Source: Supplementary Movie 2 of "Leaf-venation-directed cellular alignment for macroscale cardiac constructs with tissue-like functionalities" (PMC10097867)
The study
The authors mix cells with fibrin hydrogel, seed them into silicone (PDMS) microchannels copied from a leaf-vein network (one wide primary channel with many narrower branch channels), and test what structure and function the resulting tissue has. In this "leaf-venation-directed" (LVD) condition the channels are treated with Pluronic F-127 to prevent attachment; control channels lack this treatment.

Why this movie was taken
It is part of the functional tests on neonatal rat cardiomyocytes. It shows the branch-channel region of an LVD tissue after 5 days of culture; companion movies show the primary-channel region and the controls. Cells are loaded with the calcium dye Fluo-8 AM (green, brighter when calcium rises). No drug or electrical pacing is mentioned for this movie. Single panel, fluorescence, captured with an sCMOS camera at 50 Hz according to the methods; no clock is printed, and playback speed is not stated. Scale bar 400 µm.

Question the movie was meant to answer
Does calcium change over time in the tissue in the branch channels, and how does its timing compare between places in the field?

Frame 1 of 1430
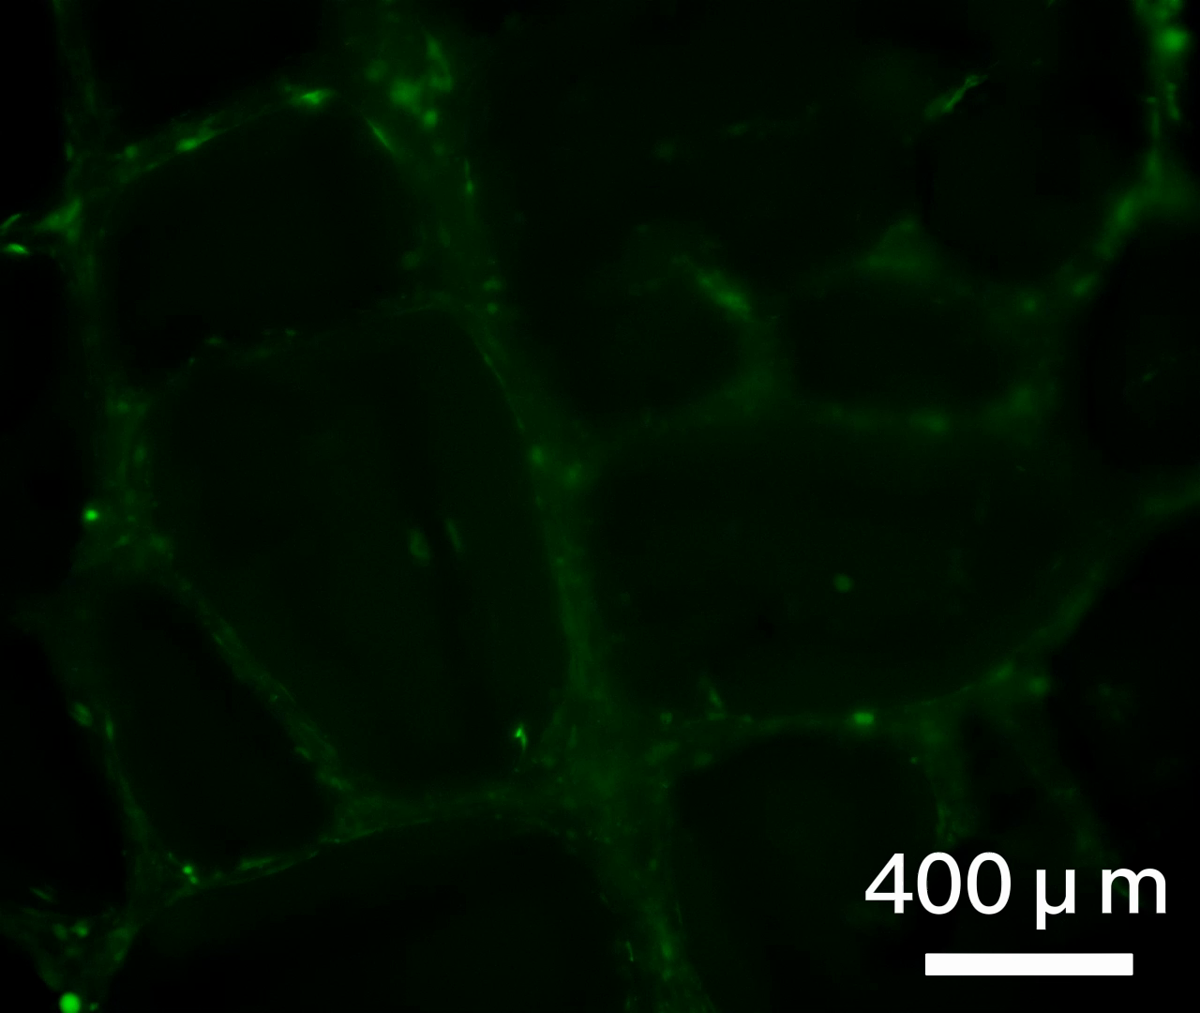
Neonatal rat cardiomyocytes, five days after seeding in fibrin, form a continuous mesh of tissue strands along the branch channels, meeting at thicker junctions and enclosing nearly cell-free islands where the PDMS stands between channels. Along several strands, narrow bright profiles lie parallel to the strand, suggesting that cells elongate along the channel; a few isolated cells or fragments sit on the islands.

In cardiomyocytes generally, an action potential opens L-type calcium channels, and the entering calcium triggers a larger release from the sarcoplasmic reticulum through ryanodine receptors. Cytosolic calcium rises within tens of milliseconds, activates the myofilaments, then falls over a few hundred milliseconds as SERCA and the sodium-calcium exchanger clear it. Gap junctions pass the depolarization between cells, so Fluo-8 timing tests whether the strands are electrically joined: coupled branches should flash nearly together or in a travelling wave, uncoupled ones independently. With no pacing mentioned, any beats are probably spontaneous.

At this moment no branch stands out as being in a full transient, so the tissue is probably in or near diastole, but one frame cannot establish a baseline or show whether some strands are still clearing an earlier beat. The scattered bright spots are probably heavily dye-loaded, calcium-overloaded or rounded dying cells, since Fluo-8 brightness also depends on loading, thickness and focus.

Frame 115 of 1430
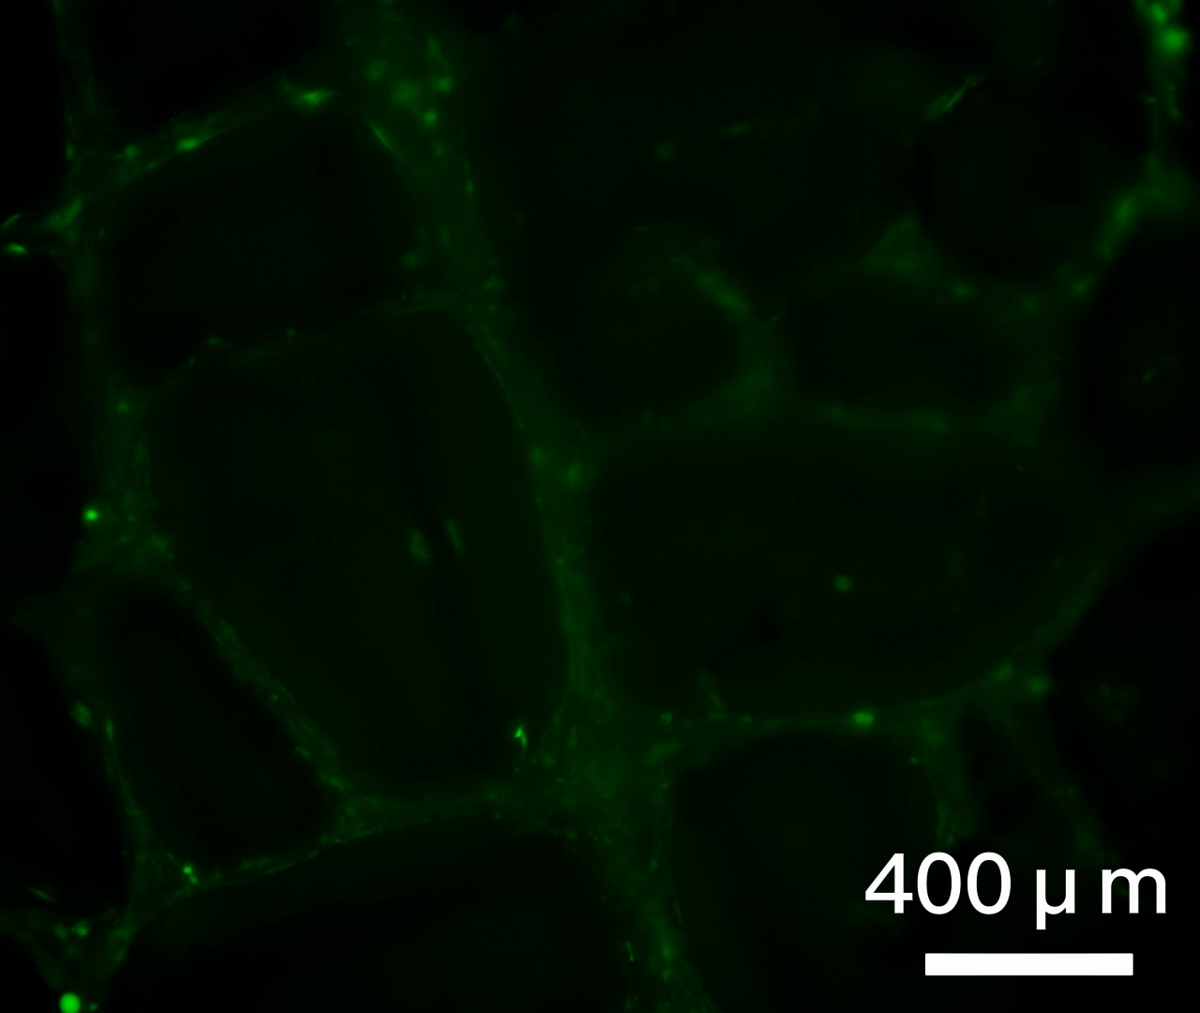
The tissue mesh fires no beat here; its cardiomyocytes are removing the last calcium of a beat that came shortly before the movie began. Fluo-8 drifts down along the small loop, the left strand and the far-right strand, while the trunk is already level. Against that shared decline, single cells follow their own schedules. On the small loop, one cell of the lower strand brightens and fades again, and one on the upper strand brightens late and stays partly raised; at the broad upper junction two rounder cells flash in turn while a neighbour dims steadily. Bleaching or focus drift could dim cells, but would not readily make neighbours move in opposite directions.

The clip shows each recorded image for about seven file frames, so this interval holds only 17 images. If they are 20 ms apart, as 50 Hz implies, it lasts about 0.3 s, but images may have been left out, so counting images is safer than seconds. The solitary signals are probably local store release in poorly coupled myocytes, or calcium signals in fibroblasts that commonly accompany such preparations. Some bright spots I called overloaded or dying are therefore live, signalling cells.

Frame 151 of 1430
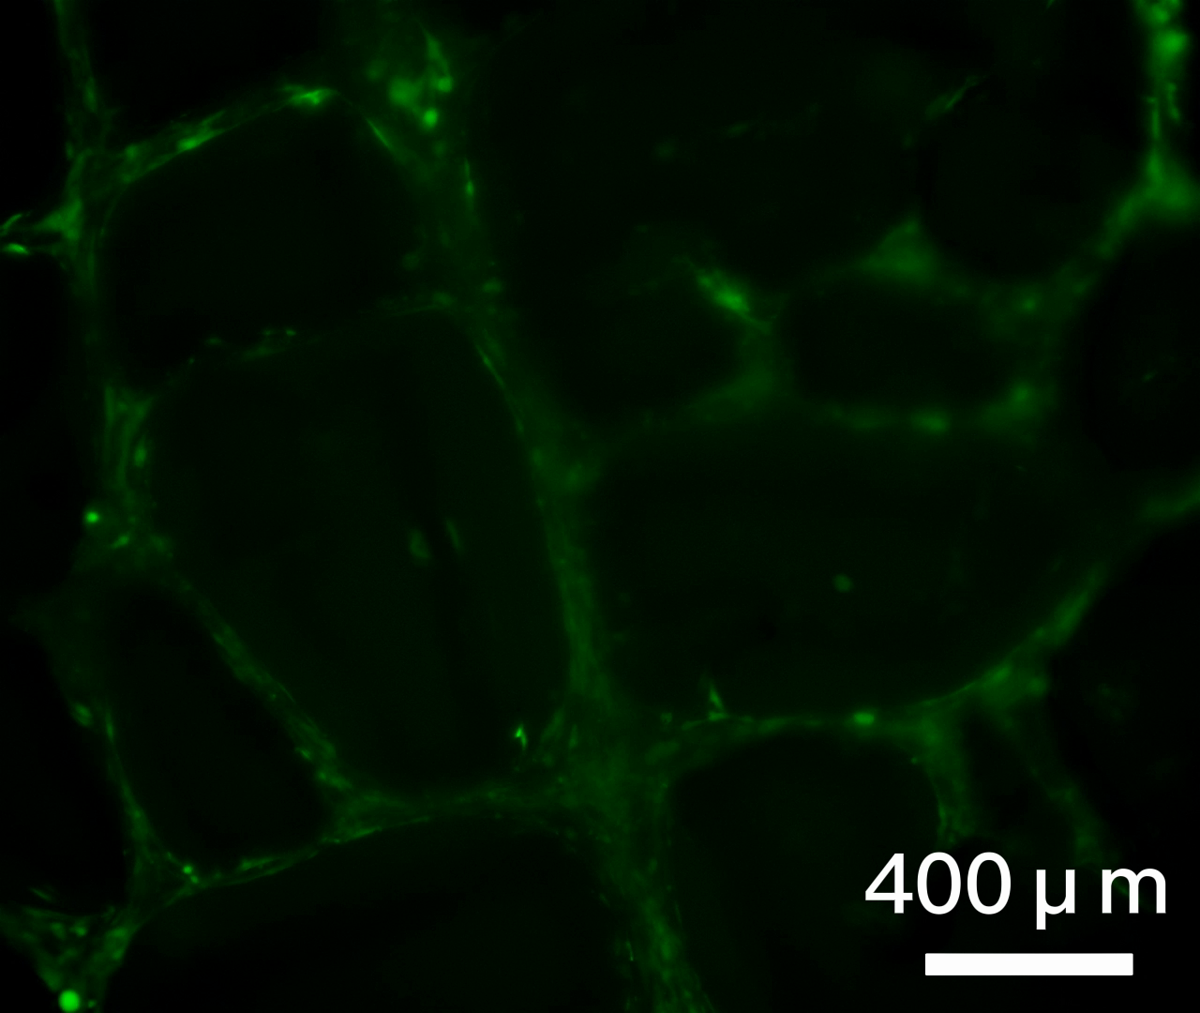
The strands now fire a beat together: a shared calcium transient sweeps the whole mesh, with Fluo-8 rising within about one to two images and then declining more slowly. That asymmetry fits rapid ryanodine-receptor release followed by SERCA and exchanger clearance.

The rise is not quite simultaneous. In its first image the junction at the foot of the left strand has reached nearly 40% of its beat amplitude, the upper left strand and lower trunk about 25%, the mid trunk 17%, the small loop only 5–12% and the far-right strand about 2%; one image later all are near full. This order suggests a wave that enters on the left and crosses to the right in less than one image interval, although a slower calcium rise on the right could exaggerate it. Three images after the peak the trunk keeps about 30% of its rise, while the left and far-right strands and the loop's far corner keep 55–70%.

Isolated cells on the islands stay flat, so this is not an illumination flash; gap-junction conduction is the likely link. The upper-junction cells join the rise too, so my suggestion of poor coupling was too broad.

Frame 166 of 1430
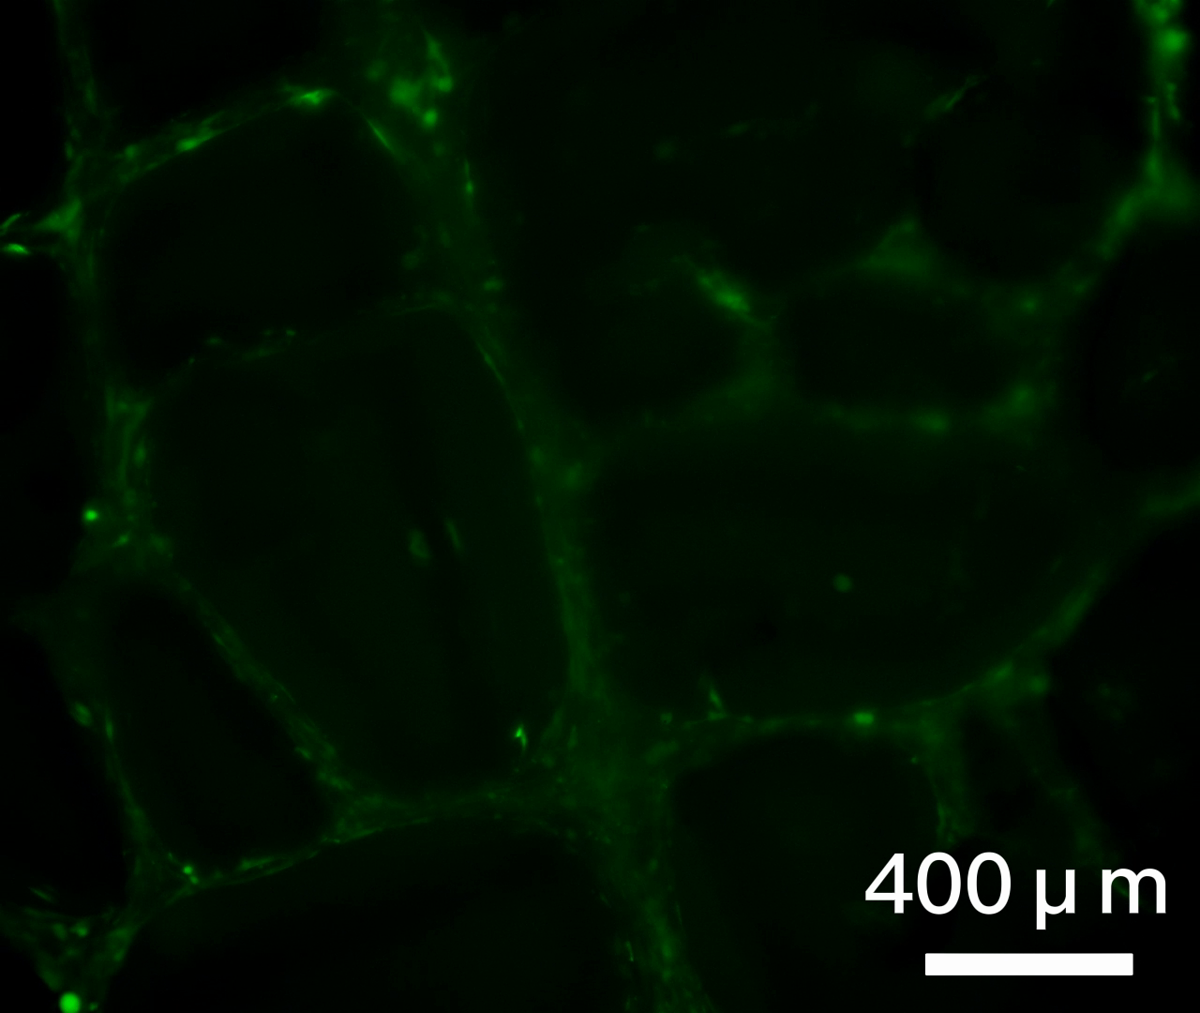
The cardiomyocytes are in the recovery phase of that beat, pumping calcium back down, and no new transient begins. Fluo-8 falls across the mesh over two successive images, most clearly in the small loop, the far-right strand and the lower-right arc. In the far-right strand the larger drop comes in the first step, as expected when SERCA and the sodium-calcium exchanger work on a shrinking calcium load. The trunk changes somewhat less and ends near rest, while the loop's far corner still holds nearly half its rise. Isolated cells on the islands hold steady, which argues against bleaching or lamp drift.

Neonatal myocytes generally clear calcium slowly, and dye buffering can prolong the tail. In one set of murine ventricular cultures, conduction ran at about 29 cm/s [PMC9541716], which would cross this 2.3 mm field in under 10 ms. Here the right side was activated less than one image behind the left but trails the trunk by several images in recovery. Its late recovery therefore probably reflects slower clearance or brighter, thicker tissue, not late activation.

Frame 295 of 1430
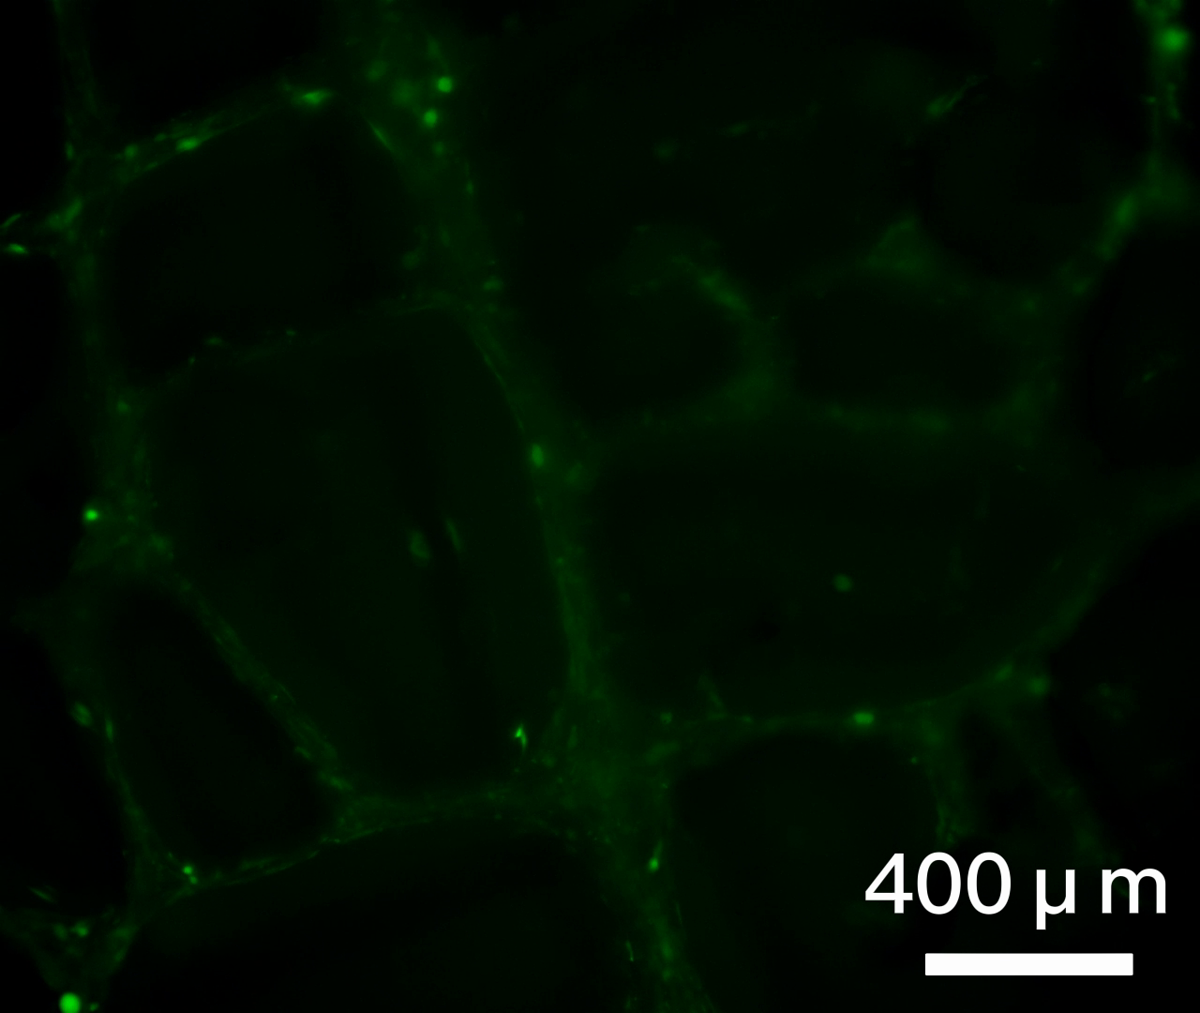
The cardiomyocytes finish clearing calcium and settle into a long diastole. Around the small loop and far-right strand, Fluo-8 falls mostly during the first several images, then changes little. This slowing decline fits SERCA and the sodium-calcium exchanger approaching resting calcium. No shared transient appears in any image, and the pause since the beat's peak has reached 23 images.

A few cells nevertheless depart from the resting network. A compact cell in the lower trunk jumps up early and stays bright, and another midway along the trunk brightens later and is still rising. At the upper junction one round cell flashes several times while a neighbour keeps dimming. These unsynchronized changes do not trigger a tissue beat; they probably reflect store release in non-myocytes or poorly coupled or calcium-stressed myocytes, which Fluo-8 cannot distinguish.

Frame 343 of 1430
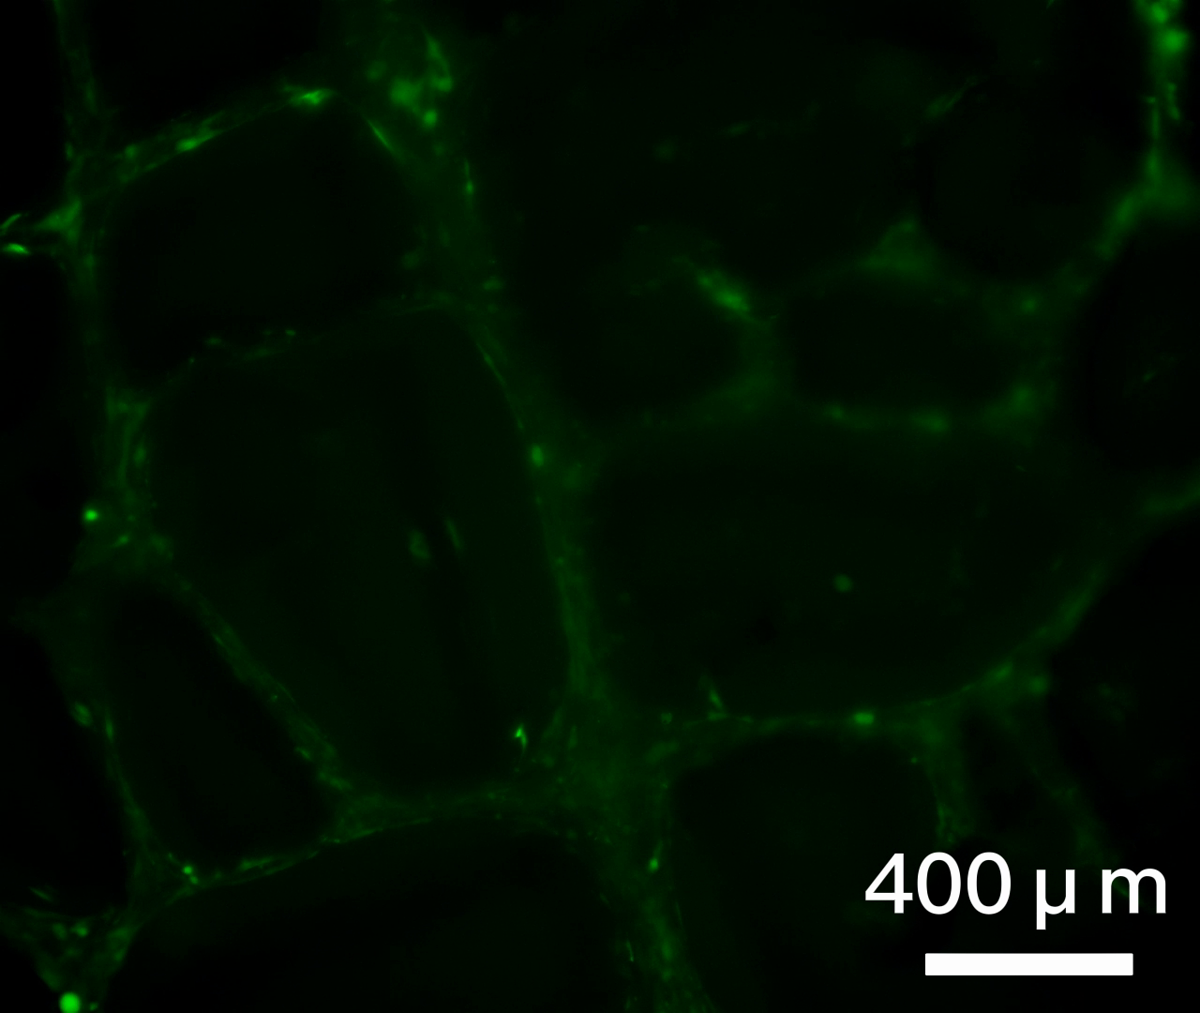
The cardiomyocytes fire a second coordinated beat, 25 images after the first one's peak. Fluo-8 rises across the whole mesh and is near full within two images, then falls more slowly. Two beats shared by every branch strengthen the case for electrical coupling through the strands.

The first image of the rise again shows the right side behind: the upper junction and lower trunk are at 85–100% of their amplitude, the upper left strand and trunk at about 70–80%, but the loop's far corner and lower-right arc at only 55%. This time the upper junction is ahead of the junction at the foot of the left strand, which led in the first beat, so the wave may enter the field by a different route. Five images after the peak the trunk is near rest while the left and far-right strands keep about a quarter of their rise, so the regional recovery difference repeats.

A pointed cell attached to the lower strand brightens with the beat, so it is probably a coupled myocyte. The round cell isolated on the island stays flat. Upper-junction cells also rise with the beat but decay more slowly, so they are not simply independent.

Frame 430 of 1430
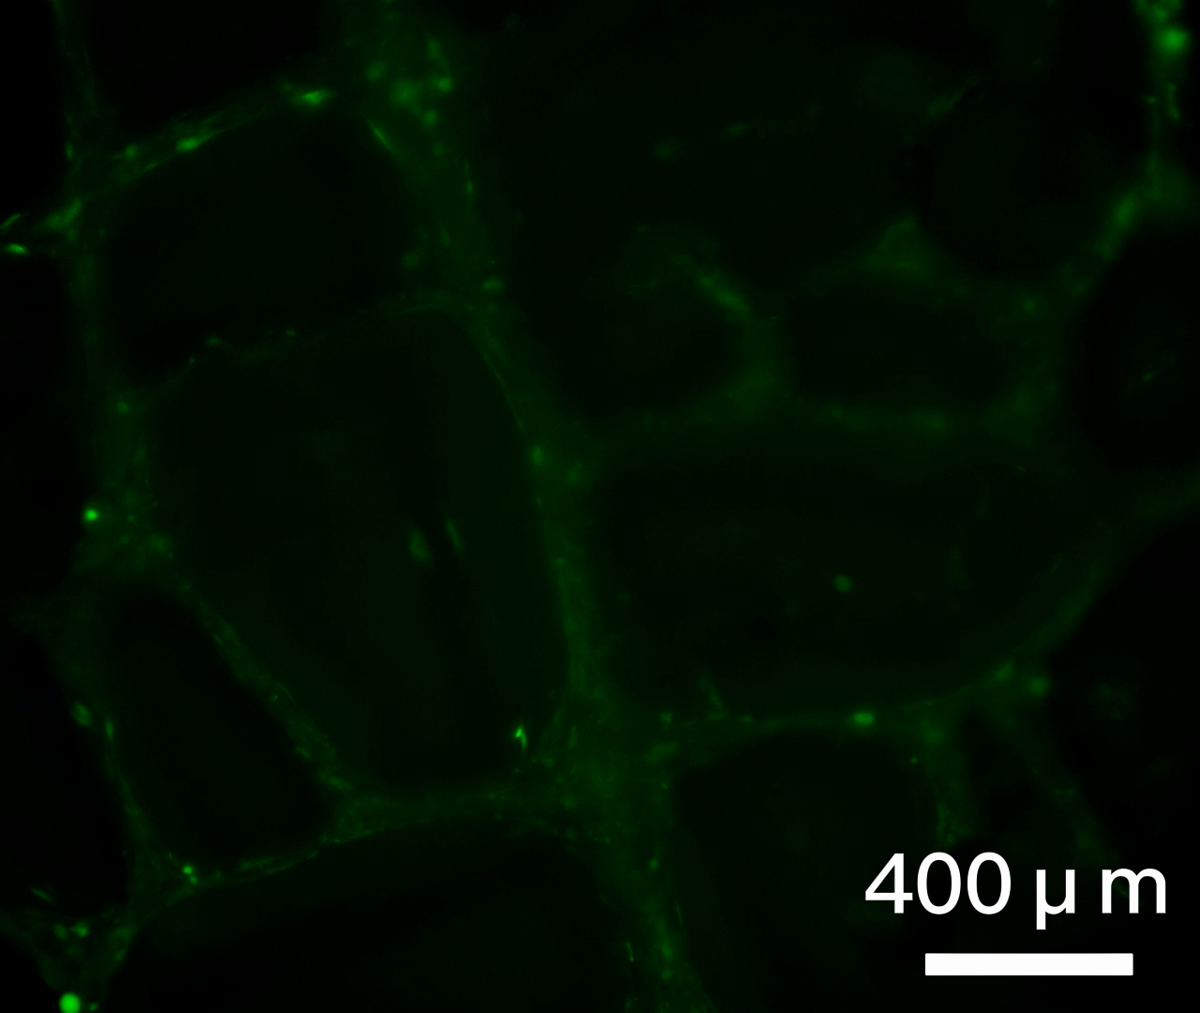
The cardiomyocytes finish clearing the second beat's calcium and return to diastole. Fluo-8 falls around the small loop and far-right strand mainly over the first four to eight images, then hardly changes, much as after the first beat. The trunk tissue, already near rest, changes little. The loop's tail thus outlasts the trunk's by several images, whereas its activation lagged by less than one, so slower clearance, or thicker, more heavily loaded tissue that keeps the tail visible, is a better explanation than late activation.

The pointed cell on the lower strand dims along with its neighbours, strengthening its identity as a coupled myocyte, while the round island cell stays flat. The compact cells in the mid and lower trunk also fade, so their raised calcium was temporary rather than terminal overload.

No third beat appears by 17 images after the second peak; a regular 25-image rhythm would put it about eight images from now.

